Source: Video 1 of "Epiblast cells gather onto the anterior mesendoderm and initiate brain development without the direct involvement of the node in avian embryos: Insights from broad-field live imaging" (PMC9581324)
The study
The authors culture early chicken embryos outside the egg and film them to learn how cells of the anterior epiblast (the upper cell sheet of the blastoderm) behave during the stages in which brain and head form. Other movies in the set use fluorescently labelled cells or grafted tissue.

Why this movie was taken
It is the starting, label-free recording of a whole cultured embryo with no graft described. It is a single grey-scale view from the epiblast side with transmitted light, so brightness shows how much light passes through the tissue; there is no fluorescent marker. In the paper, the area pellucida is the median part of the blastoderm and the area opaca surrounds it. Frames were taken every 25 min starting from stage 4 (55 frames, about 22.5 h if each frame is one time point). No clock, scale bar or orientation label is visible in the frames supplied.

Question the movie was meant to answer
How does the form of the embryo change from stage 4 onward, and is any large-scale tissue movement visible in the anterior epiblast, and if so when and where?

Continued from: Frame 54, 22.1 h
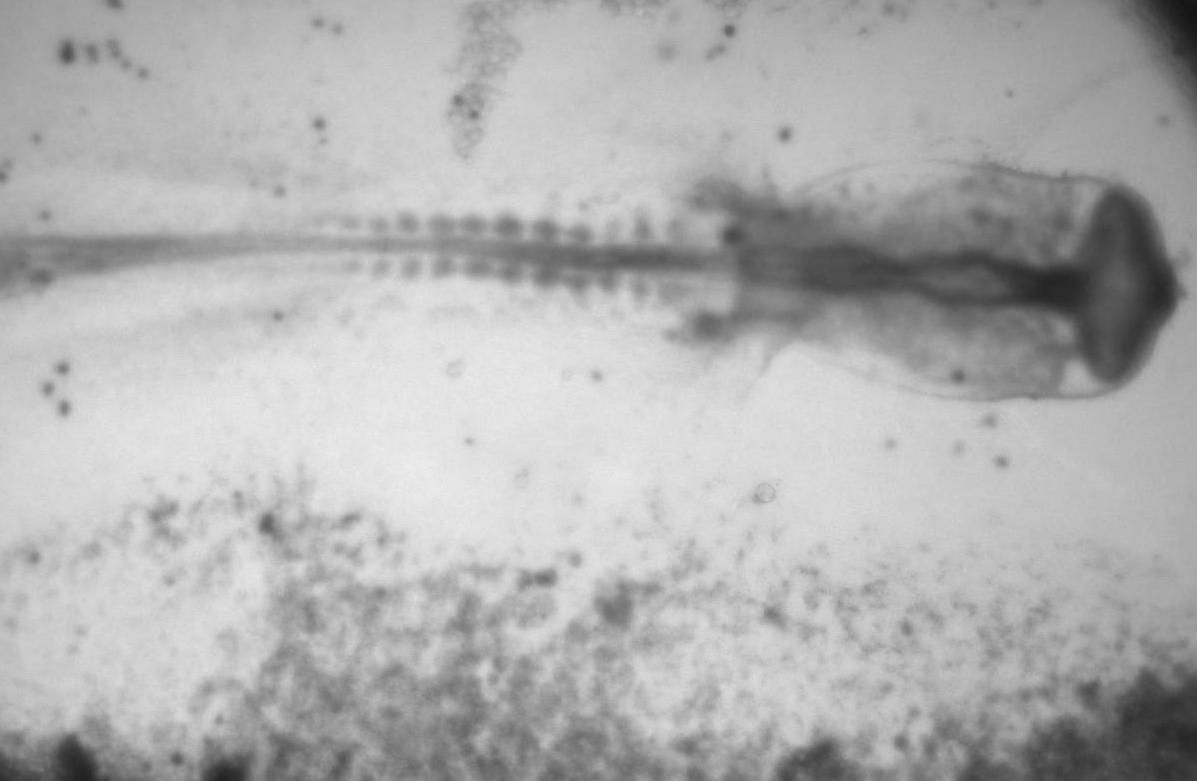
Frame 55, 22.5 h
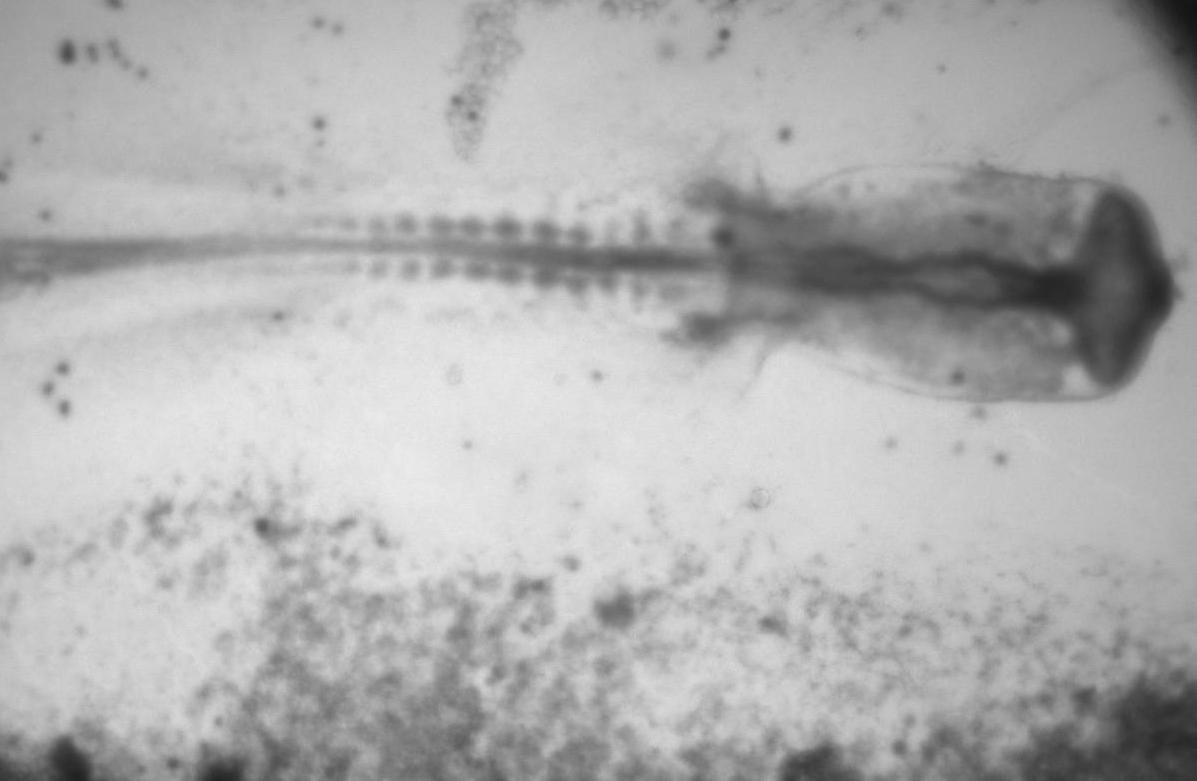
Little changes in this last 25 minutes, but the foregut is probably still lengthening. Its arch and the flanking dense wings creep tailward while the somites beside the trunk hold their places, so the arch is moving relative to the axis rather than drifting with the whole embryo. The head tip slips back less than the arch does. The optic outgrowths and the bowed midbrain walls keep essentially the same form, and no additional somite pair is clear; in chick a pair takes roughly 90 minutes to form, so none need appear in this interval. A beating heart still cannot be identified.

Over the whole recording, the clearest large-scale movement in the anterior epiblast is the convergence of the broad neural plate toward the midline, beginning around 6 to 7 h and strongest in front from about 8 to 10 h. Folding, head elongation and local brain swelling follow. Without labels, the movie shows tissue boundaries converging, not which cells travelled or by what routes.

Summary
The embryo turns a flat cell sheet into a folded head and segmented axis. At 0 h (stage 4) it has a dense primitive streak and a flat anterior epiblast; by 2.9 h the area pellucida has lengthened by about a quarter. From about 4.2 h a broad, denser disc, probably neural plate, lies around and ahead of the streak tip. It narrows and lengthens from about 6 h. From 7.9 to 10.4 h its front draws sharply to the midline as paired folds and the head fold appear, probably by convergent extension followed by bending. By 13.3 h a dome-shaped head projects forward and the first somites have appeared close together in time. The folds then approach each other in the head and at somite level, and the gap between them is nearly gone by 19.2 h. Optic vesicles probably expand from about 15 h; the tube behind becomes distinctly wavy by 19.6 h and the midbrain walls bow out from about 20 h. Meanwhile the foregut arch retreats tailward and somites reach about ten pairs, while the posterior plate keeps narrowing.

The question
The movie answers form and timing clearly, but tissue movement only partly. The anterior epiblast changes from a broad plate (5.4 h) to a narrow, folded brain rudiment (13.3 h). Large-scale convergence toward the midline starts around 6 h and is strongest at the front of the plate from about 8 to 10 h, best seen in the 7.5 to 10.4 h frames; forward head extension follows. Dark specks beside the plate move forward and toward the midline, while patches at and behind the streak's front move tailward. From 5.4 h many dark spots, probably on the dish or optics, stay fixed, so stage drift cannot explain this. The layer of the specks is unknown, and density boundaries mix epiblast with mesoderm and endoderm. Labelled cells are needed to show which epiblast cells converge, and from where; in other embryos, labelled anterior epiblast cells converge on the axis from mid stage 5 at 70 to 110 µm/h (PMC9017232).

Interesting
First, the forebrain widens from about 15 h while the tube just behind stays narrow, with only a faint waviness from about 18 h, until the midbrain bows out from about 20 h. Expansion may therefore be locally timed by wall stiffness or bending rather than by lumen pressure alone. I am confident of the sequence, but not of the cause. Draining the lumen or locally inhibiting actomyosin would test it.

Second, the foregut arch moves tailward toward the first somites while the somites and forebrain slip back only about a quarter as far (19.2 to 22.5 h). A dark body that left the midline beneath the front of the plate after 9.2 h stays beside the arch as it moves tailward to the end. The foregut may therefore lengthen mainly at its rear rim, with rim tissue itself travelling. Confidence is moderate, because heart tissue may redraw the arch and the body's layer is unknown; labelling rim endoderm and mesoderm separately would test it.

Third, yolky patches move outward on one flank as the plate narrows (7.5 h), but later move tailward near the midline much more than laterally. Lower layer and epiblast may be uncoupled early, then share axial elongation. Confidence is low to moderate, since patch depth is inferred; two-colour labelling of both layers would test it.

